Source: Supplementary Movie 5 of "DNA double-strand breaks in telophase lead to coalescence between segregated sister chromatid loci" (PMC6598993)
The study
The authors arrest Saccharomyces cerevisiae in telophase with the temperature-sensitive cdc15-2 allele (37 °C), after sister chromatids have segregated. They then break DNA, mostly with the radiomimetic drug phleomycin, and examine how the cells respond.

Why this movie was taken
It follows bulk nuclear DNA in a living telophase-arrested cell about 1 h after adding phleomycin (10 µg/mL). Movie 4 is the mock-treated counterpart; Movies 6 and 7 show other phleomycin-treated cells. Red is the histone variant H2A-mCherry, which labels all nuclear DNA. The white outlines are not explained; they are probably cell edges from bright field. Single panel, wide-field fluorescence, single focal plane, stated as 2 s per frame for 2 min. The file has more frames (141, about 112 distinct) than this implies, so exact time per file frame is uncertain. No clock or scale bar is visible in the frames supplied.

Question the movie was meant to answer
How is histone-labelled DNA distributed in a phleomycin-treated telophase cell, and does its shape, brightness or position change over a couple of minutes?

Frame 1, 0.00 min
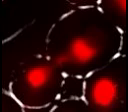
This dumbbell-shaped yeast cell is held in telophase, with its sister chromosome sets already parted into mother and bud. Normally the kinase Cdc15, in the mitotic exit network, helps release the phosphatase Cdc14, which brings down Cdk activity so the spindle disassembles and the cell divides. Without working Cdc15, the cell stops just before this. Yeast mitosis is closed, so in such arrests the two nuclear lobes typically stay joined through the neck by a thin stretch of nucleus and an elongated spindle, neither labelled here.

Phleomycin has had about an hour to break the DNA. Because each sister, the usual template for accurate repair, now lies in the other cell body, the movie asks whether the damaged chromatin stays parted and still. H2A-mCherry reports where chromatin is, not where it is broken.

At this moment most chromatin sits in two separate masses, a compact, round one in the smaller body and a broader, uneven one in the larger, probably the mother. Much weaker histone signal reaches from the larger mass toward the neck, so a little chromatin probably extends between them. It could be a lagging or stretched chromosome region, or a damage-induced protrusion; out-of-focus light may blur its extent, and one frame cannot show whether it is moving.

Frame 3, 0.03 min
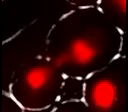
The two main chromatin masses hold their places in mother and bud, so the cell remains in its telophase arrest, with no sign over a few seconds at most of the sister sets coming back together. Each mass keeps its form and brightness, apart from a small shift shared with the cell outlines and the neighbouring nucleus, which is not chromatin movement.

The weak histone signal between them may be less static. It was a faint patch beside the larger mass, and now forms a more even, slanting strand pointing through the neck toward the smaller one. A thin chromatin thread could change this fast by flexing, or by being carried with the nuclear envelope or spindle, since it holds far less material than the main masses. A small focus change could also make it look more continuous. With only one new exposure, I cannot say that chromatin has advanced toward the neck, or that phleomycin is the cause.

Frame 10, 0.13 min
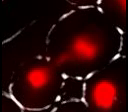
The mother's chromatin mass is now moving and changing shape, while the bud's mass barely does, so the two sister sets remain apart but are not equally still. Over these few seconds the mother's mass goes from broad and lobed to a narrower, slanted body, slightly farther from the neck. Most of this change comes at the end, while the cell edges stay put, so it is not whole-cell drift. Astral microtubules pulling or pushing on the spindle pole, which holds the centromeres, could shift or turn the nucleus this quickly. The mass also dims, which more likely means that it tilted or moved partly out of the single focal plane than that histone was lost.

The weak strand toward the neck persists throughout, bending midway and then straightening somewhat. That favours a real, flexible chromatin thread over a passing blur, but it has not visibly gained material or advanced toward the bud. Whether phleomycin causes either motion cannot be judged without the mock-treated cell.

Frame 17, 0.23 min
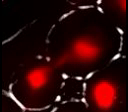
The mother's chromatin mass keeps turning and softening while the two sister sets stay apart. Its two lobes blur into one broad, still elongated body whose long axis swings by about 10 degrees, with its centre moving very little. That fits a nucleus turning or tilting in place better than one being pulled toward the bud. Its core dims by about 5%, but its total histone signal falls no faster than the bud's, and the neighbouring nucleus also shrinks a little. Bleaching therefore explains the overall loss, and tilting the softer core.

The bud's mass, nearly still until now, develops a faint shoulder facing the neck from about midway, and the thread from the mother lies straighter and points toward it. Both sides may therefore be connected to one thin chromatin bridge, or share a stretched nuclear envelope under changing tension from the spindle. The signal between them is weak, yet stays well above the glow at the same distance elsewhere around the masses, which favours a thin bridge. A short gap could still be blurred over, and no bulk chromatin has crossed the neck.

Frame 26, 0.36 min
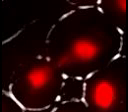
The mother's chromatin mass gathers into a rounder, more compact body with a brighter core, while its centre stays almost unmoved. The core regains about 5% or more, but the total histone signal of this mass stays level, so histone has been regathered in view rather than gained. The nucleus is probably rocking or rolling back into focus, perhaps pushed by astral microtubules; local compaction of its chromatin would look similar.

The bud's mass changes the opposite way: its bright core shrinks and its total signal falls a few per cent, while the shoulder facing the neck broadens. Bleaching can account for that small loss. The two lobes could be tilting together along a shared spindle and envelope, or the bud's chromatin could be starting to spread toward the neck. A focus drift could also produce opposite core changes if the lobes lie at different depths.

The weak strand becomes shorter-looking and blurrier near the bud, but the dip there is only about 5% and the faint signal through the neck never disappears. Chromatin is therefore not advancing steadily across the neck, and the sister masses remain apart.

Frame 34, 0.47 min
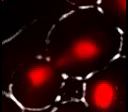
The bud's chromatin now shifts slightly toward the neck, while the mother's mass flattens. The bud's bright core fills in toward its neck-facing shoulder and draws back a little from the far side, becoming wedge-shaped. This happens gradually, mostly in the second half, against steady cell edges, so it is local nuclear movement or turning rather than drift. The mother's mass goes from nearly round to about 1.4 times as long as wide while its core stays bright and its centre nearly fixed, as a turning nucleus would appear. The two lobes no longer change in opposite ways, which weakens the shared-tilt and focus explanations.

The weak strand again reaches nearer the neck, lying less steeply and in line with the bud's shoulder. Its slight retreat in the last interval was therefore reversible, as expected of a flexible thread. A pull through a shared nuclear envelope or chromatin bridge, or a change in spindle force, could draw the bud's chromatin this way. The signal in the neck remains very faint, so the sister masses are slightly closer but have not joined.

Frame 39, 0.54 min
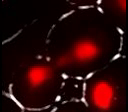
The approach of the two sister sets pauses, and the chromatin mostly shifts within each cell body. The bud's mass keeps its wedge shape and its shoulder toward the neck, with only a slight turn of its far end, so the earlier shift has neither continued nor reversed. The mother's mass moves slightly sideways, about level with the neck rather than toward it, and becomes a little less flattened. These small steps against steady cell edges fit a nucleus rocking on its spindle attachments better than a sustained pull drawing the sisters together.

The weak strand still points toward the bud and looks slightly broader where it meets the mother's mass, but its tip does not advance. This supports a lasting, flexible link to the mother's chromatin, with no clear transfer of material.

The neighbouring cell's nucleus also changes outline, so small shape changes on this timescale are not peculiar to this dumbbell cell. That cell was presumably exposed to phleomycin too, so it cannot separate drug effects from ordinary nuclear motion.

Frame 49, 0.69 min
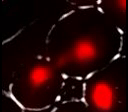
The bud's chromatin resumes its small shift toward the neck, so the earlier pause was not the end of the movement. Its far edge draws in while its neck-facing side edges forward, turning the wedge into a rounder mass, against steady cell outlines. The mother's mass also rounds up as its far side retracts, but its neck-facing edge does not advance. Its change is therefore better read as chromatin gathering or the nucleus turning than as travel toward the bud.

The sister masses' centres are now slightly closer, mostly through these retreating far sides, and the gap hardly narrows. A small loss of outward spindle force, letting a stretched shared envelope or chromatin bridge recoil, could draw both lobes in like this; rocking out of the single focal plane remains possible.

The weak strand keeps its reach toward the neck without thickening, so there is still no sign of bulk chromatin crossing.

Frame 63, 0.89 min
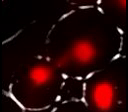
The two sister chromatin masses draw a little closer again, while the mother's mass softens. The distance between their centres shrinks by about 4%, mostly late, as the mother's mass edges toward the neck and the bud's mass pulls in its tapered far end. Relaxing tension along the nucleus would do this, though tilting could mimic it.

The mother's mass first broadens, then rounds up, and its core fades by about a tenth. Its total histone signal falls only about 5%, close to the bud's 4%, so most of the loss is shared and is best put down to bleaching or slow focus drift. Only the softer core needs an explanation of its own, probably the mother's nucleus tilting or sinking a little; the bud's core is too bright in this display to show a comparable small loss. Histone loss or decondensation is not needed.

The weak strand loses its brighter patch, and the end nearer the neck brightens, leaving a more even, straight streak. Chromatin along a flexible thread may have spread toward the bud or moved in depth; the sister masses remain separate.

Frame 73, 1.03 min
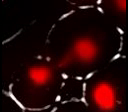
The mother's chromatin mass backs away from the neck, reversing the approach of the last interval, and the faint link toward the bud thins. The sister centres move about 6% farther apart, almost all of it by the mother's mass while the bud's centre and the cell edges stay put. The reversal weakens my earlier suggestion of steadily relaxing tension between the lobes. Back-and-forth movement, perhaps from changing astral microtubule forces, fits better than a one-way recoil.

The weak strand becomes straighter and narrower as the mother's mass withdraws, yet its tip stays close to the neck. Its faintest stretch, next to the bud, loses about a fifth of its signal, more than either main mass. A thin bridge being stretched would behave this way; so would a thread sliding out of the focal plane. A strand that merely trailed from the mother should have retreated with it, so its far part may be held near the neck.

Both main masses dim by about 4%, and the bud's core fades too as it turns into a blunt wedge. This shared dimming fits bleaching or slow focus drift, and is no sign of histone leaving the mother alone.

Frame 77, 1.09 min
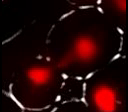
The mother's chromatin mass keeps edging away from the neck, so the sister centres move a little farther apart. The bud's mass, still a blunt wedge, spreads slightly at its far side, and their earlier approach is now undone. Back-and-forth forces on the spindle poles explain this better than a one-way recoil. Histone signal hardly changes: the mother's core gains about 2% while its total does not, and the bud's gains about as much. That is too little to say that either nucleus has rocked back into focus.

The weak strand broadens and curves slightly, while its tip again stays near the neck as the mother's mass withdraws. It gets no brighter, and its faintest stretch beside the bud stays as thin as it was. This strengthens the case that its far part is held there, although focus could alter its width.

The neighbouring cell's nucleus shifts even farther than either sister mass, while the cell edges stay put. Nuclear movements of this size therefore need no chromatin bridge between sisters, and are not by themselves evidence that the two sets are being drawn together.

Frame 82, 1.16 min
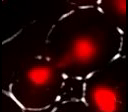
The mother's chromatin mass edges back toward the neck, ending its recent withdrawal, while the sister sets stay apart. Their centres come about 4% closer, a step as large as the earlier ones, and the bud's mass turns slightly with its centre nearly fixed. Small moves in alternating directions still fit fluctuating forces on the spindle poles, with no lasting pull together.

Both sister masses brighten together by more than a tenth, mostly in a single step midway, and the neighbouring nuclei and the dim haze in the cytoplasm brighten as well. A change common to separate cells points to focus or illumination, not to the mother's nucleus rocking or to new histone, so brightness before and after this step should not be compared directly.

The weak strand keeps its slant and its tip near the neck. Its faintest stretch beside the bud brightens with the shared step, then a little more in the last exposure, by about a quarter in all against some 13% in the masses. The link may be starting to recover from its thinnest state, but one exposure beyond a focus change is weak evidence, and no bulk DNA has crossed.

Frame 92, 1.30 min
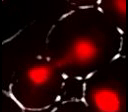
The weak histone strand now reaches farther through the neck, almost to the bud's chromatin, while both main masses stay nearly in place. It extends gradually, from about a third of the way through the interval, and its faintest stretch brightens by about a quarter while neither main mass brightens noticeably. This change therefore belongs to the strand and is not a shared focus step. Because the bulk masses barely move, the strand is probably a flexible thread that swings or slides by itself, perhaps carried by the nuclear envelope or spindle. Chromatin could be advancing along it, or a bridge already there could be coming into the focal plane. Either way, its visible tip is less fixed near the neck than I suggested earlier.

The bud's mass narrows slightly into a blunt wedge with its shoulder toward the strand. Between the two, the faintest signal is now roughly twice what glow from the two masses alone should give, and it forms a narrow ridge. That makes a histone-poor bridge the likeliest reading, though blur could hide a short gap. The neighbouring nucleus also shifts, so nuclear movement alone does not require such a bridge. The sister masses remain apart.

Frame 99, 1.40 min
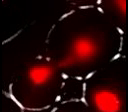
The strand draws back from its long reach of the last interval, so its approach to the bud's chromatin was brief. It keeps most of that reach for much of the interval, then ends nearer the mother, steeper and thicker toward its base. Chromatin along a flexible thread may be gathering back toward the mother, or the thread's far end may have left the focal plane. Either way, steady chromatin advance along it now looks unlikely.

The mother's mass shifts slightly sideways rather than along the mother–bud axis and becomes a little more compact, which would tilt an attached thread this way. The bud's mass sharpens into a wedge and edges a little toward the neck, against steady cell edges. The bud's chromatin thus moves inward even as the visible strand withdraws. An unseen link, such as the shared envelope, or changing spindle force could draw it in, but the sister masses remain apart.

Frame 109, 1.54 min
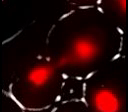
The bud's chromatin turns until its long axis points along the weak strand, so the two sister sets now lie almost in line through the neck. The mass changes from a flat-topped wedge to a slanted oval late in the interval, within the last two exposures, with a faint shoulder reaching toward the strand. Its centre does not advance and may slip back slightly, so the nucleus is probably rotating or being stretched locally, not travelling to the mother. Tension along a shared envelope or thin chromatin bridge would align it this way, as could a turning spindle pole.

At about the same time the strand gathers a brighter patch near the neck while its base toward the mother fades by about a tenth. The total signal along the strand hardly changes, so a little chromatin may have slid along it toward the bud, which weakens my suggestion that it was gathering back toward the mother. The thread may instead simply be bending through the focal plane. The faintest stretch between strand and bud also brightens, strengthening the case for a link. The mother's mass softens and shifts only slightly, and the bulk sister masses stay apart.

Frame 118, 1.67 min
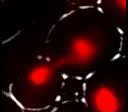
A faint histone strand now runs almost without a break from the mother's chromatin to the bud's, the best evidence so far that a thin chromatin bridge joins the sister sets. Its weakest point, beside the bud, becomes brighter than at any earlier moment. Late in the interval the brighter patch near the neck fades while the stretch between it and the bud's shoulder gains signal, and the strand's total hardly changes. Chromatin already in the bridge has therefore more likely slid or stretched toward the bud, or swung into the focal plane, than been newly delivered. This is its second long reach, which favours a lasting bridge of changing visibility over a thread growing toward the bud. Blur between the two masses could still hide a short gap.

The mother's mass becomes triangular around midway and edges toward the neck, bringing the sister centres about 3% closer, while the bud's far end draws in slightly. Closer masses would slacken the bridge and could let more chromatin gather in its middle. The neighbouring nucleus changes outline at about the same time, so a small focus change may contribute. The bulk sister sets stay apart.

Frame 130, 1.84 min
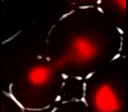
The sister sets draw to their closest so far and then jump apart again, and the chromatin bridge between them thins without breaking. For the first half they edge together. Then, within two exposures of about two seconds each, the mother's and the bud's masses move in opposite directions and their centres separate by nearly 6%. A short burst of spindle force, or release of a tether between the lobes, could act this fast. The mother's mass lengthens into a slanted oval and the bud's becomes rounder and less aligned with the bridge, so turning of the nuclei may contribute.

The strand first gathers a soft, brighter patch near the neck as the sisters approach, and that patch fades at the same moment as they jump apart. Slack in a flexible bridge, taken up when its ends separate, would explain both; part of it leaving the focal plane would also dim it. Its weakest point near the bud loses only about an eighth of its signal and stays well above the surrounding glow, which favours a lasting bridge over a free end that swings close to the bud. The neighbouring nucleus becomes pointed, so such reshaping is not special to this cell.

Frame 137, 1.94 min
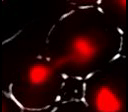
The faint chromatin bridge between the sister sets persists while the nuclei make only small turns. Its weakest point near the bud keeps the same signal throughout, and the middle of the strand brightens only slightly as it becomes smoother and lies less steeply. No new chromatin has visibly been delivered. A slightly slackened or reoriented thread explains this best, and its persistence along the same path after the recent jump favours a lasting bridge over a free end that happens to swing close. Blur could still hide a short gap at the bud's edge.

The bud's mass goes from flattened to rounder from about midway and drifts a little sideways rather than toward the neck, so it is probably turning, not being reeled in. The mother's mass becomes slightly more compact with a brighter core, while its total signal does not rise, again as a turning nucleus would appear, and its centre edges very slightly toward the neck. The sister centres therefore end only about 1% closer, a change too small to attribute to tension. The neighbouring nucleus also shifts slightly while the cell edges hold, so ordinary nuclear jostling remains possible. The bulk sister sets stay apart.

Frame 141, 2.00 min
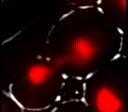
The chromatin bridge thins slightly again while both main masses stay in mother and bud. In a single step late in the interval, its weakest point near the bud dims by about a tenth and a soft patch gathers near the neck, but the strand does not break. A flexible thread that bends, or partly leaves the focal plane, could change this abruptly; one exposure cannot tell these apart.

At the same step, the bud's mass goes from round to a blunt wedge, broadening on its far side and slipping very slightly away from the neck. Its reshaping has now coincided with changes in the strand several times, which fits mechanical coupling through a thin bridge or shared envelope. The neighbouring nucleus also broadens slightly, however, so a small focus change may contribute. The mother's mass barely changes.

Over these two minutes a histone-poor strand has joined the two masses at nearly every moment, changing in brightness and shape without visible bulk transfer. That indicates mobile chromatin between still-separate sisters. In the mock-treated companion movie the signal falls nearly to background at the neck and the masses lie farther apart, so phleomycin is a plausible cause, though that is one cell against one.

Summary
Cdc15 normally promotes mitotic exit, so without it this cell stays in telophase, its sister chromatin parted between mother and bud. Because yeast mitosis is closed, an elongated nucleus and spindle probably still link the lobes (a long, thin nuclear bridge is described for late mitosis; PMC11253511), though neither is labelled. H2A-mCherry shows two bulk chromatin masses throughout, joined by a weak, histone-poor strand whose faintest point, beside the bud, stays above the glow expected from the masses. The masses turn, reshape and move back and forth: their centres are farthest apart at about 0.2 min, draw closer by 0.9, part by 1.1, are closest at about 1.8, then jump apart by nearly 6% within two exposures. Fluctuating spindle-pole forces fit this better than steady recoil. The strand is thinnest at about 1.03–1.09 min and strongest around 1.26–1.33 and 1.64–1.67 min, and it thins without breaking afterwards. At 2.00 min the bulk sister sets remain separate.

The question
The movie answers most of it. Histone-labelled DNA lies in two unequal bulk masses with a faint bridge between them, visible at 0.00, 0.47, 1.03, 1.54 and 2.00 min. Shape clearly changes: the bud's mass goes from round (0.00) to wedge (0.47, 1.03), slanted oval (1.54) and blunt wedge (2.00). Position changes modestly, the distance between the sisters varying by about 6% either way, and no bulk chromatin visibly crosses the neck. Both masses lose roughly a quarter of their signal by 1.03 min, then brighten together by more than a tenth at about 1.1 min, along with neighbouring nuclei; these are bleaching and a shared focus or illumination change, not changes in DNA content. Only the mother's extra loss of core brightness suggests its nucleus tilting. In the mock-treated companion, signal nearly vanishes at the neck and the sisters lie about two-thirds of a cell length apart, against about 0.4 here. Phleomycin is therefore a plausible cause, with one cell on each side. Blur in a single plane still cannot exclude a short gap in the bridge.

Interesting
First, histone signal shifts along the strand. Between 1.40 and 1.67 min it fades at the mother's end, gathers near the neck and then brightens beside the bud, with little change in total. A small packet of chromatin may travel along the bridge, or the bridge may bend through focus. Sister loci are reported to approach and coalesce after such breaks in late mitosis (PMC12604858), so a bridge could be a path for this. Fast z-stacks with labelled chromosome arms, rDNA and nuclear envelope would test it.

Second, the strand's patch fades just as the sisters jump apart at about 1.8 min, and the bud's mass reshapes with strand changes at 1.54 and 2.00 min. Mechanical coupling is possible, but confidence is low because focus may contribute. Correlating three-dimensional motion with labelled spindle poles, then cutting the bridge or spindle by laser, could separate the causes.

Third, the neighbouring nucleus ends displaced farther than either sister mass, while cell edges hold. Nuclei may therefore be mobile without sister linkage, although that cell's stage is unknown. I am confident of the displacement in projection, not its cause. Tracking nuclei with and without phleomycin, and after microtubule depolymerization, would test it.

